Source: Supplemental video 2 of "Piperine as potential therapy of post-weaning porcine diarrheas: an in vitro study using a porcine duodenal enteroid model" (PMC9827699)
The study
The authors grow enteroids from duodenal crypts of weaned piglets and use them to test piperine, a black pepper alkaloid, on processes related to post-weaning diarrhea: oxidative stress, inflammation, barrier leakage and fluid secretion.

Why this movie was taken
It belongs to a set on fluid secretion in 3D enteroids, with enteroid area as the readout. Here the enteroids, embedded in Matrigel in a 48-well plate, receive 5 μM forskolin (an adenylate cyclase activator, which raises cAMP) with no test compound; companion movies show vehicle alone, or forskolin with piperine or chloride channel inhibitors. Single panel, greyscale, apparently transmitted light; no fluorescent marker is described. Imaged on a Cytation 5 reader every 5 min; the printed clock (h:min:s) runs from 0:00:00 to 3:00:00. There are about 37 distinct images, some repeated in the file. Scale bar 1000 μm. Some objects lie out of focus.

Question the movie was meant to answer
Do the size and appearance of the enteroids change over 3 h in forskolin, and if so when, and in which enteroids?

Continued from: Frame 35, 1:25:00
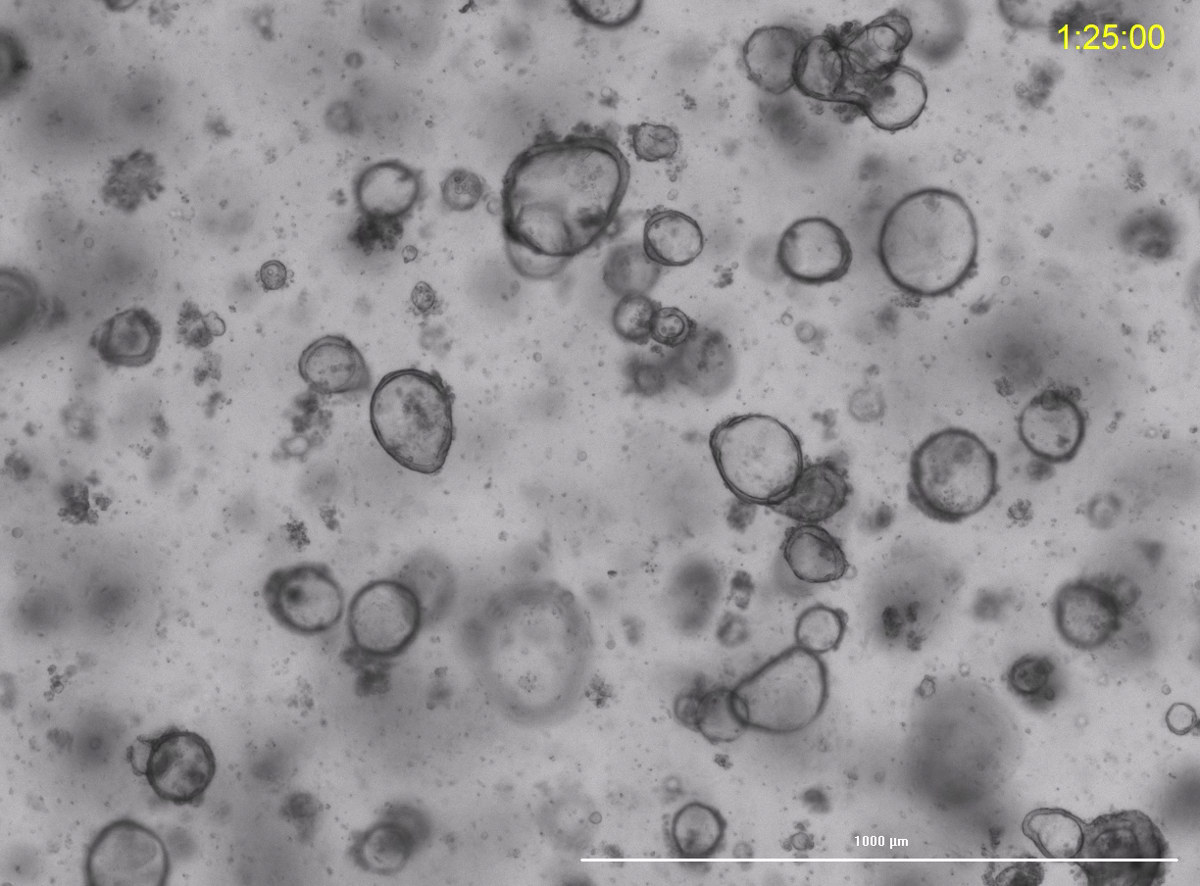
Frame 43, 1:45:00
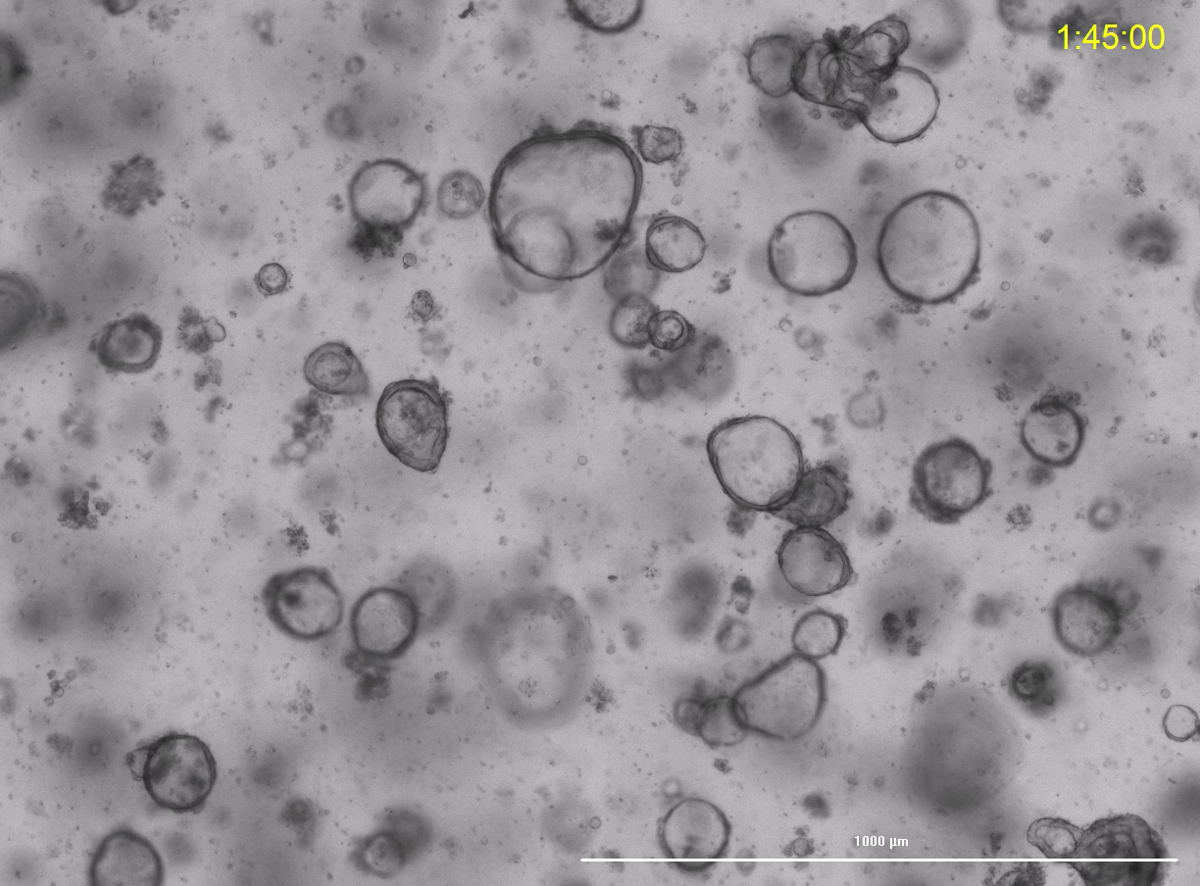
The enteroids now show full fill-and-empty cycles. The largest sac refills by a similar step every five minutes, from about 205 to 255 µm, nearly doubling its volume and returning to its earlier peak as its wall thins. Any leak there has therefore closed or become small relative to secretion, so my suggestion of a persistent leak at 1:15 now looks unlikely. Two other emptied sacs also recover, from about 115 to 145 µm and from 87 to 110 µm.

The pear-shaped enteroid holds near 145 × 180 µm until 1:40, then drops to about 118 × 155 µm by 1:45, its wall thickening. It emptied from almost the same size 40 minutes earlier, which fits a mechanical limit of its own: probably wall tension opens junctions or a weak spot, then recoil lets it reseal. Slow filling and sudden loss still argue against reabsorption.

Sustained refilling suggests chloride secretion has not desensitized by 1:45, although channel activity is not measured directly.

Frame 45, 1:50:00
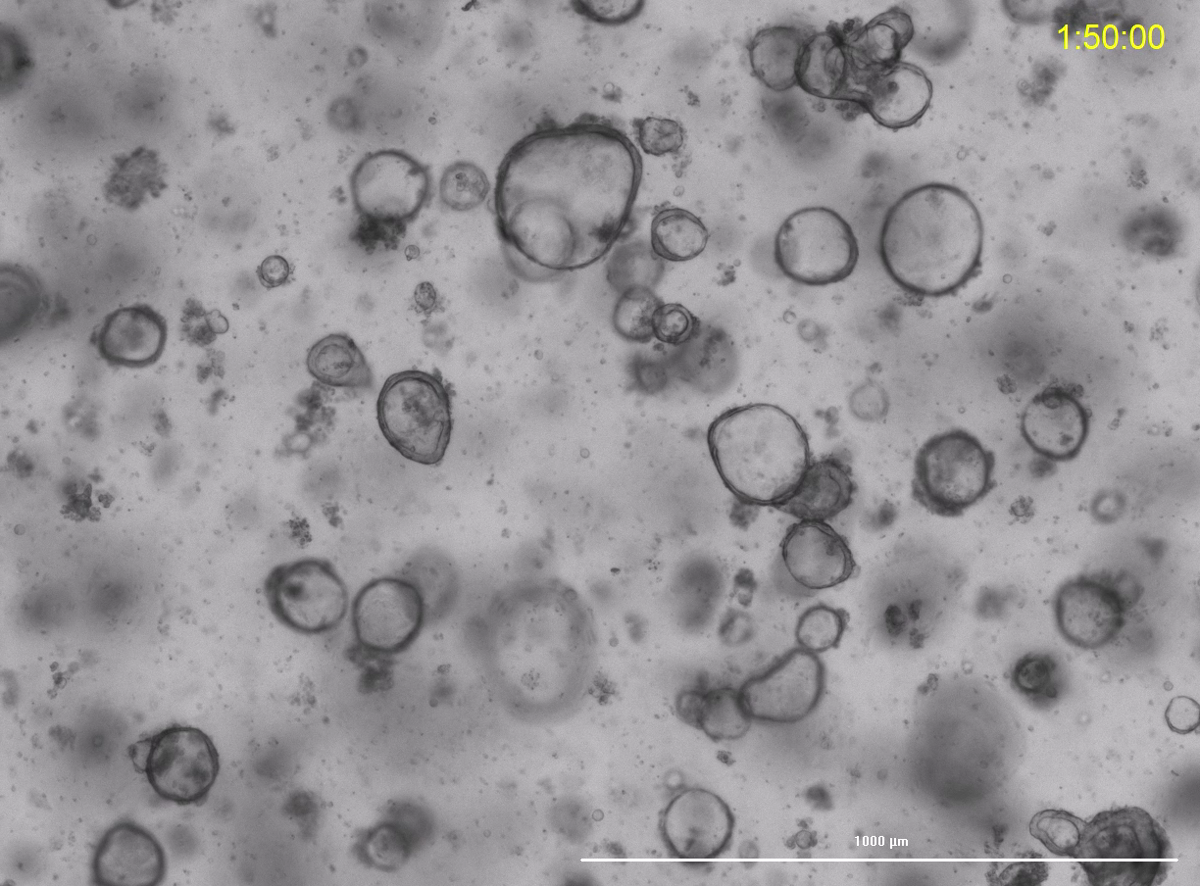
Several enteroids lose fluid again after refilling, some near a size at which they emptied before. The round cyst that dropped from 145 µm at 1:20 has refilled to that size and now falls to about 135 µm as its wall thickens. The largest sac slips from about 255 to 245 µm, a shallow loss from close to the size it held before 1:10. With the pear-shaped enteroid, this fits a tension threshold in each epithelium, probably set by its junctions or a weak spot. The threshold is loose, however: the round cyst first emptied from about 160 µm at 35 min, and later from about 144 µm.

Emptying is sharper elsewhere. A sac in the folded cluster falls from about 130 to 108 µm, losing some 40% of its volume. A wedge-shaped one shrinks from about 155 × 147 to 140 × 123 µm and one side bows inward, so luminal pressure there has probably dropped.

Secretion continues meanwhile: the pear-shaped enteroid begins refilling, and a smooth cyst grows from about 158 to 168 µm.

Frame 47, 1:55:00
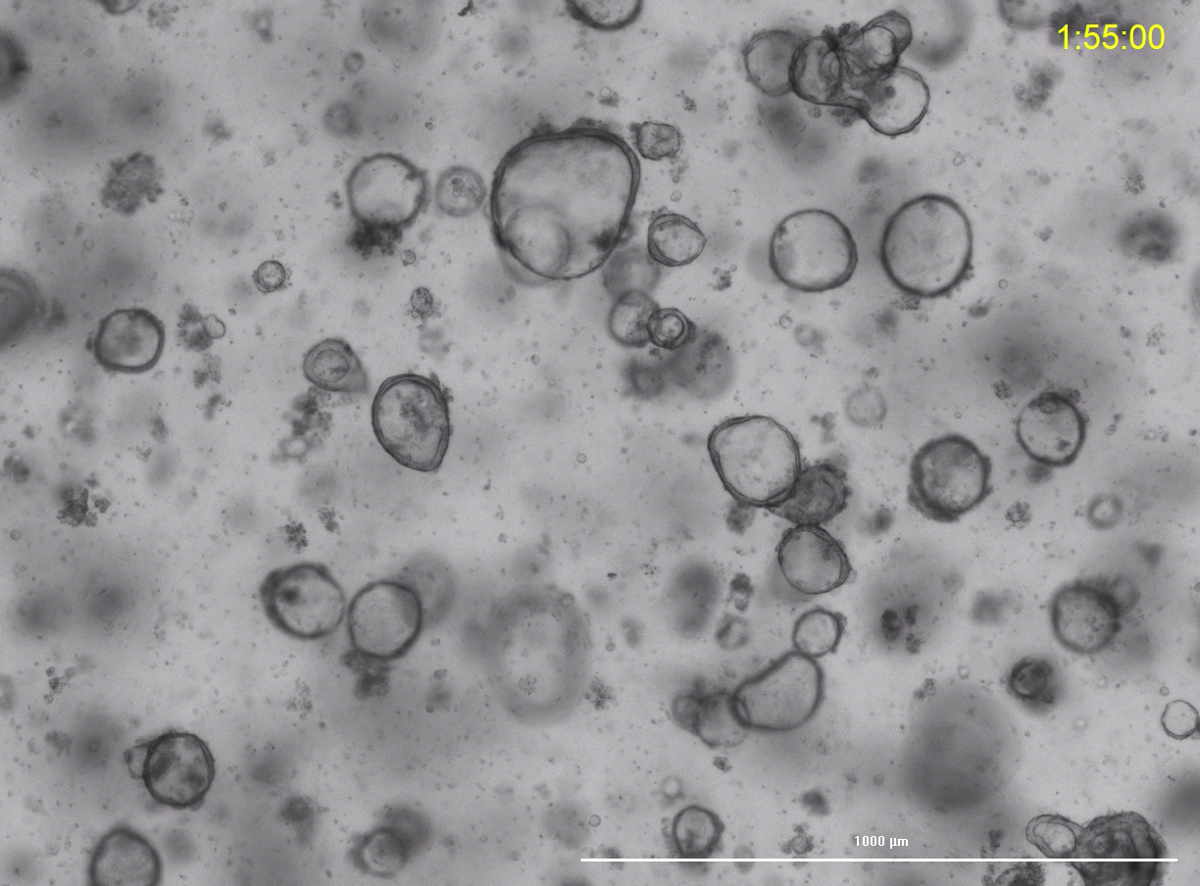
Secretion is refilling several enteroids while others reach the point of loss. The pear-shaped one grows from about 123 × 159 to 131 × 165 µm, and the wedge-shaped one from about 140 × 125 to 153 × 131 µm as its inward-bowed side fills out. The epithelium there evidently holds fluid again.

Two large smooth cysts meanwhile lose roughly a quarter of their volume: one narrows from about 169 × 189 to 151 × 173 µm, the other from about 169 to 153 µm, with a thicker, double-contoured wall. A smaller cyst falls from about 118 to 84 µm, shedding some 60% of its volume; its thick wall and small lumen fit recoil after a brief breach, though none is resolved.

The small losses at 1:50 went no further: the largest sac regains about 247 × 255 µm, and the round cyst about 147 × 135 µm. Release can be shallow and rapidly reversed, so a tension threshold, if present, need not trigger complete emptying.

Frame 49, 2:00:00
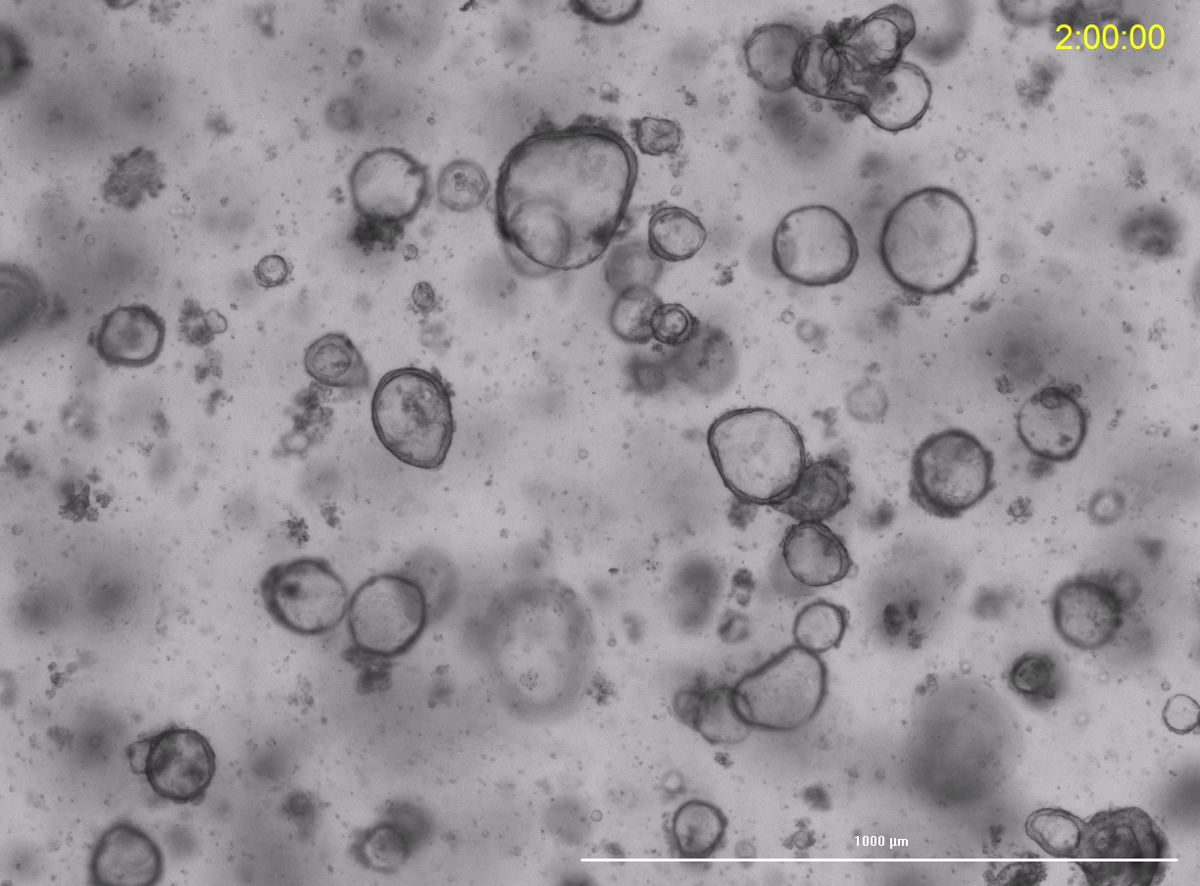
The enteroids that released fluid last interval are already refilling, so their epithelia seem to hold pressure again within minutes. The two large smooth cysts recover from about 151 × 173 to 163 × 177 µm and from about 153 to 163 µm, each regaining some 15–20% of its volume. Reabsorption would have to reverse unusually quickly to do this; a short-lived leak that closes as stretched cells recoil is more likely, although no opening is resolved. The pear-shaped enteroid continues to about 137 × 169 µm, still below the size at which it twice emptied, and the wedge-shaped one reaches about 157 × 141 µm with its side pushed outward. Secretion therefore persists two hours into forskolin.

The largest sac instead loses about 15% of its volume, narrowing to roughly 233 × 240 µm as its wall thickens. Its pause near the peak was brief, and emptying has resumed, gradually as before 1:15. The round cyst merely hovers near its recent peak.

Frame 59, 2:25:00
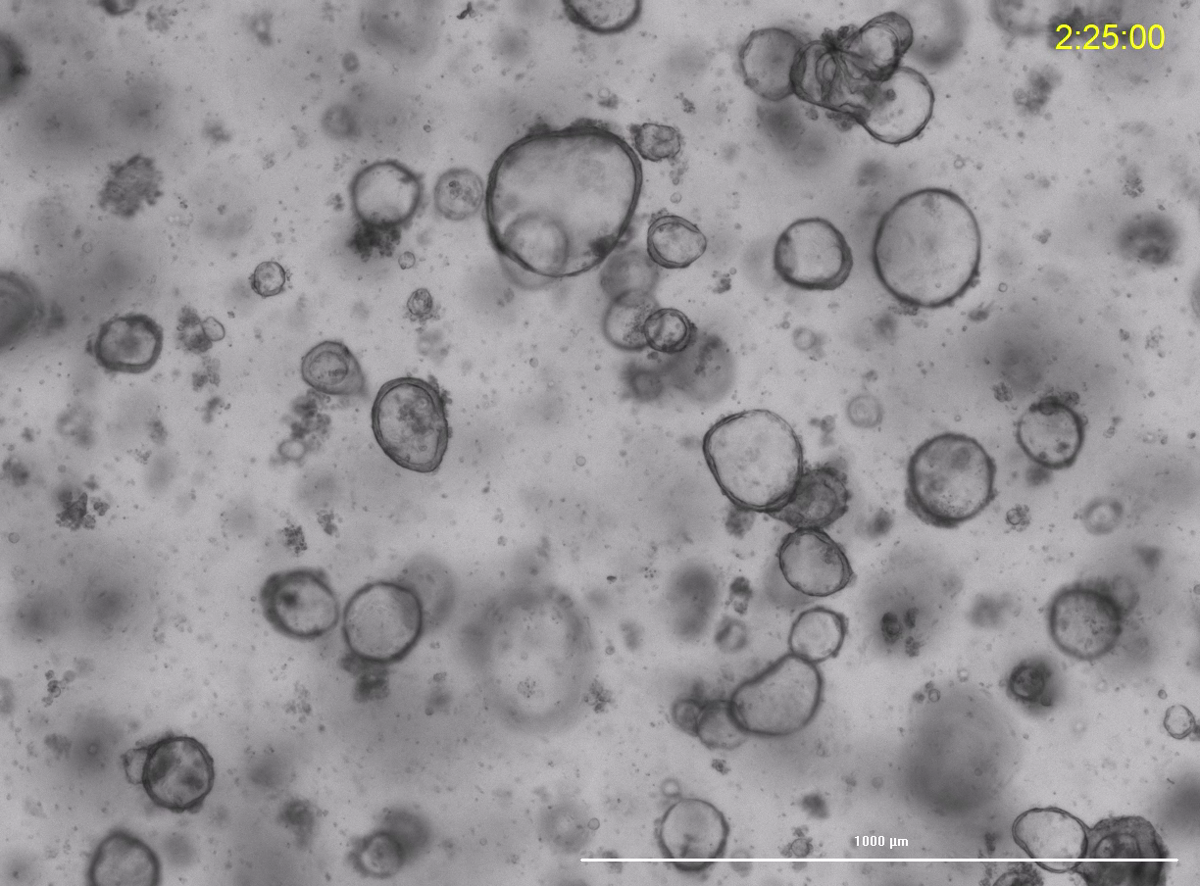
The enteroids keep secreting well past two hours, and some pass the size at which they last lost fluid. The largest sac narrows to about 218 µm wide by 2:05, then widens steadily to about 260 µm, matching the size it held around 1:00. The larger of the two paired smooth cysts reaches about 183 × 200 µm, beyond the 169 × 189 µm at which it leaked before 1:55 but level with its first peak at 40 min. These sacs have therefore returned to sizes they held before rather than stretched to new ones, and each can vent below its largest size. Leak onset probably depends on more than overall stretch.

The pear-shaped enteroid refills to about 145 × 180 µm by 2:10, then shrinks over two intervals to about 127 × 155 µm by 2:20 as its wall thickens, its third emptying from nearly the same size. The round cyst again drops from near 150 µm, to about 130 µm by 2:25.

A smaller enteroid falls from about 117 to 85 µm by 2:05, then largely refills, and another, attached to a dark mass, more than doubles its volume. Secretory drive clearly persists.

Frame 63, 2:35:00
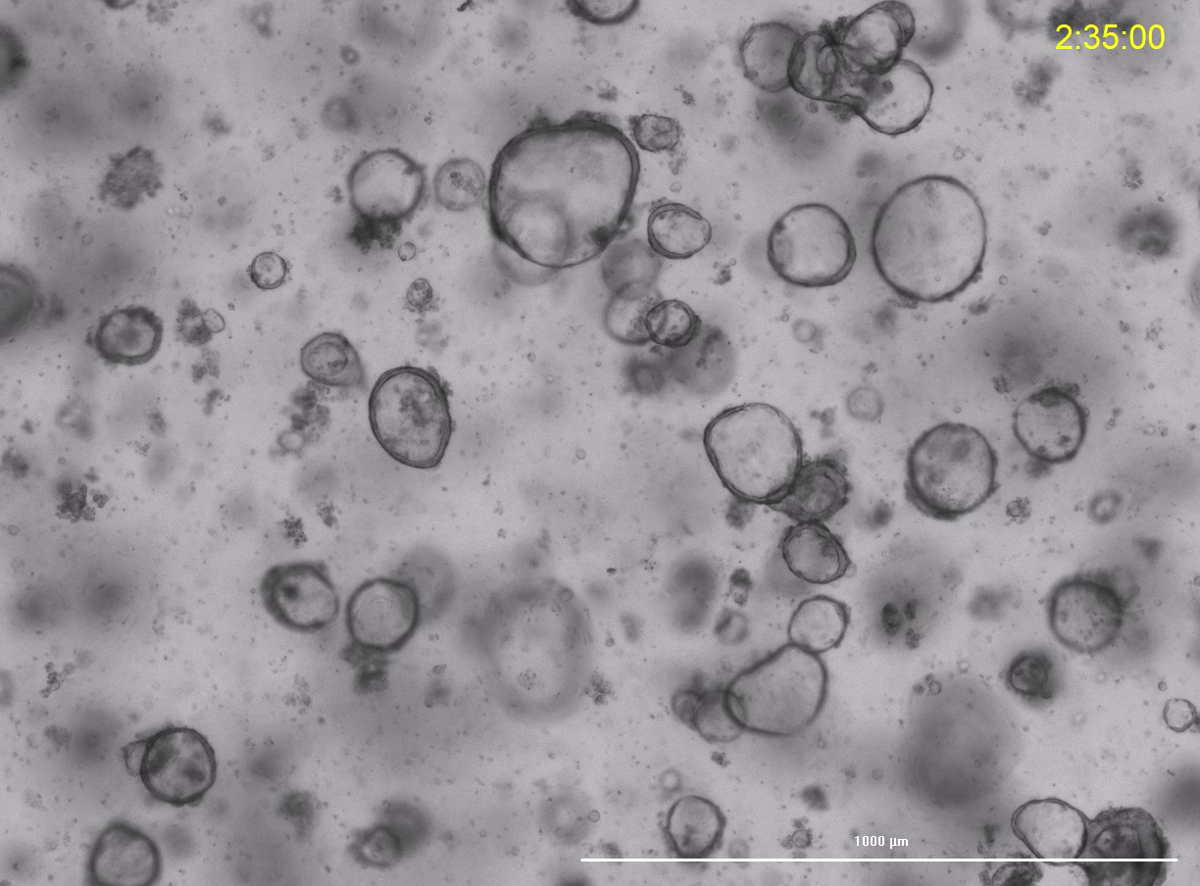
The enteroids keep secreting while each vents on its own schedule, at sizes that vary a little from cycle to cycle. The largest sac creeps to about 265 µm by 2:30, then falls to about 249 µm with a thicker wall, a loss of roughly 15–20% just beyond the plateau it held around 1:00. Its wall may have yielded slightly or resealed stronger. A smooth cyst that leaked from about 169 µm before 1:55 turns again near that size, dropping to about 160 µm. An ovoid enteroid close by shrinks from about 127 to 109 µm after 2:30, its wall thickening as if recoiling.

Others gain fluid. The pear-shaped enteroid refills to about 141 × 171 µm, nearing its usual emptying size, and the round cyst returns to about 147 µm. The wedge-shaped one (about 171 × 155 µm) regains about the size of its first peak, and the largest smooth cyst (about 193 × 211 µm) exceeds its own of 40 min, so anion-driven secretion probably remains strong.

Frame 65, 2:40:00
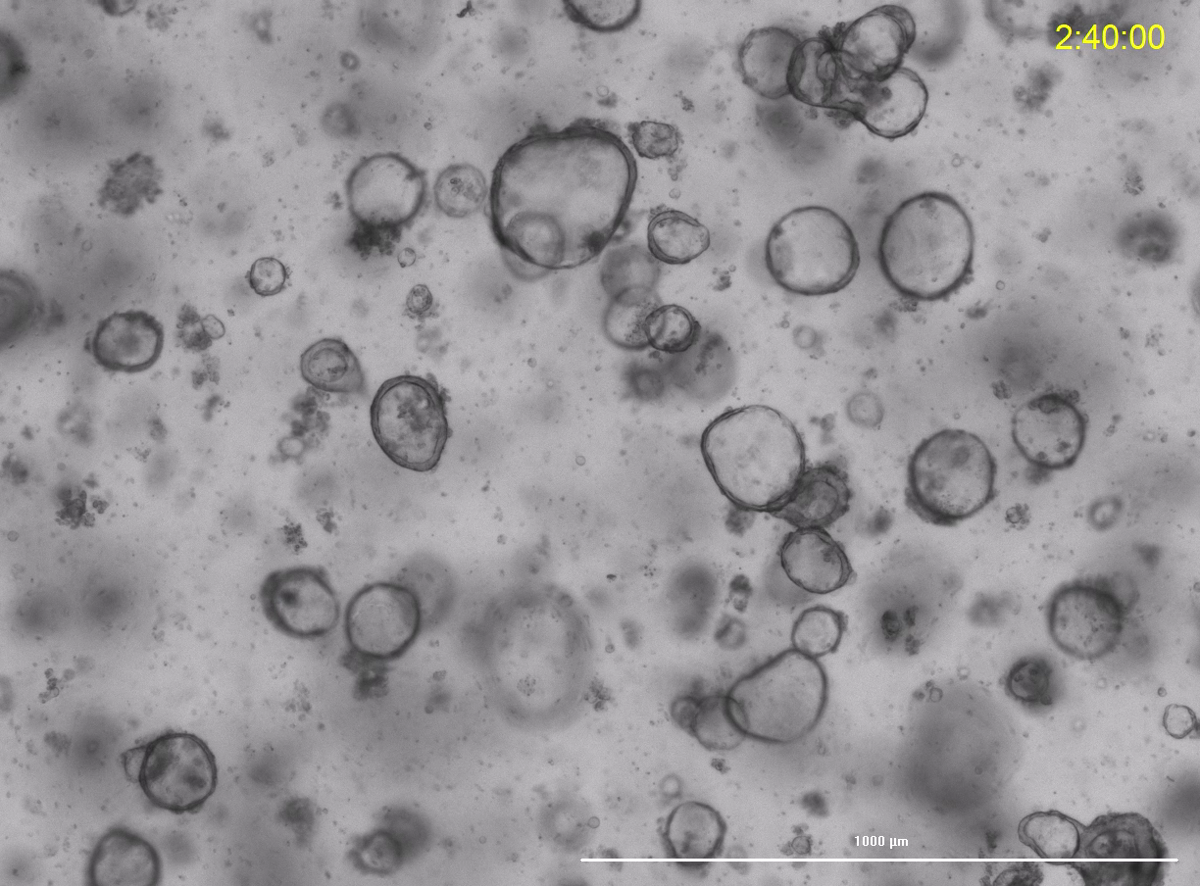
The enteroids keep filling and venting, and the venting size varies in both directions. The largest smooth cyst, which had just passed its 40-min peak, drops from about 192 × 210 to 157 × 179 µm in five minutes, losing roughly 40% of its volume as its wall thickens. It had vented from smaller sizes in between, so larger filling this time delayed release rather than escaping it. Its round neighbour swells to about 157 × 149 µm, past the 145–150 µm at which it repeatedly lost fluid but still within its first peak at 35 min. The pear-shaped enteroid, the most regular until now, shrinks to about 131 × 160 µm without reaching 145 × 180 µm in any frame, weakening the idea of a fixed threshold. Repeated stretch possibly alters wall compliance or junction strength, or the weakest spot changes.

Two small cysts also empty sharply, one beside the wedge-shaped enteroid from about 103 to 87 µm wide. The smooth cyst that dipped to 160 µm recovers to about 170 µm, so secretion still outpaces loss there.

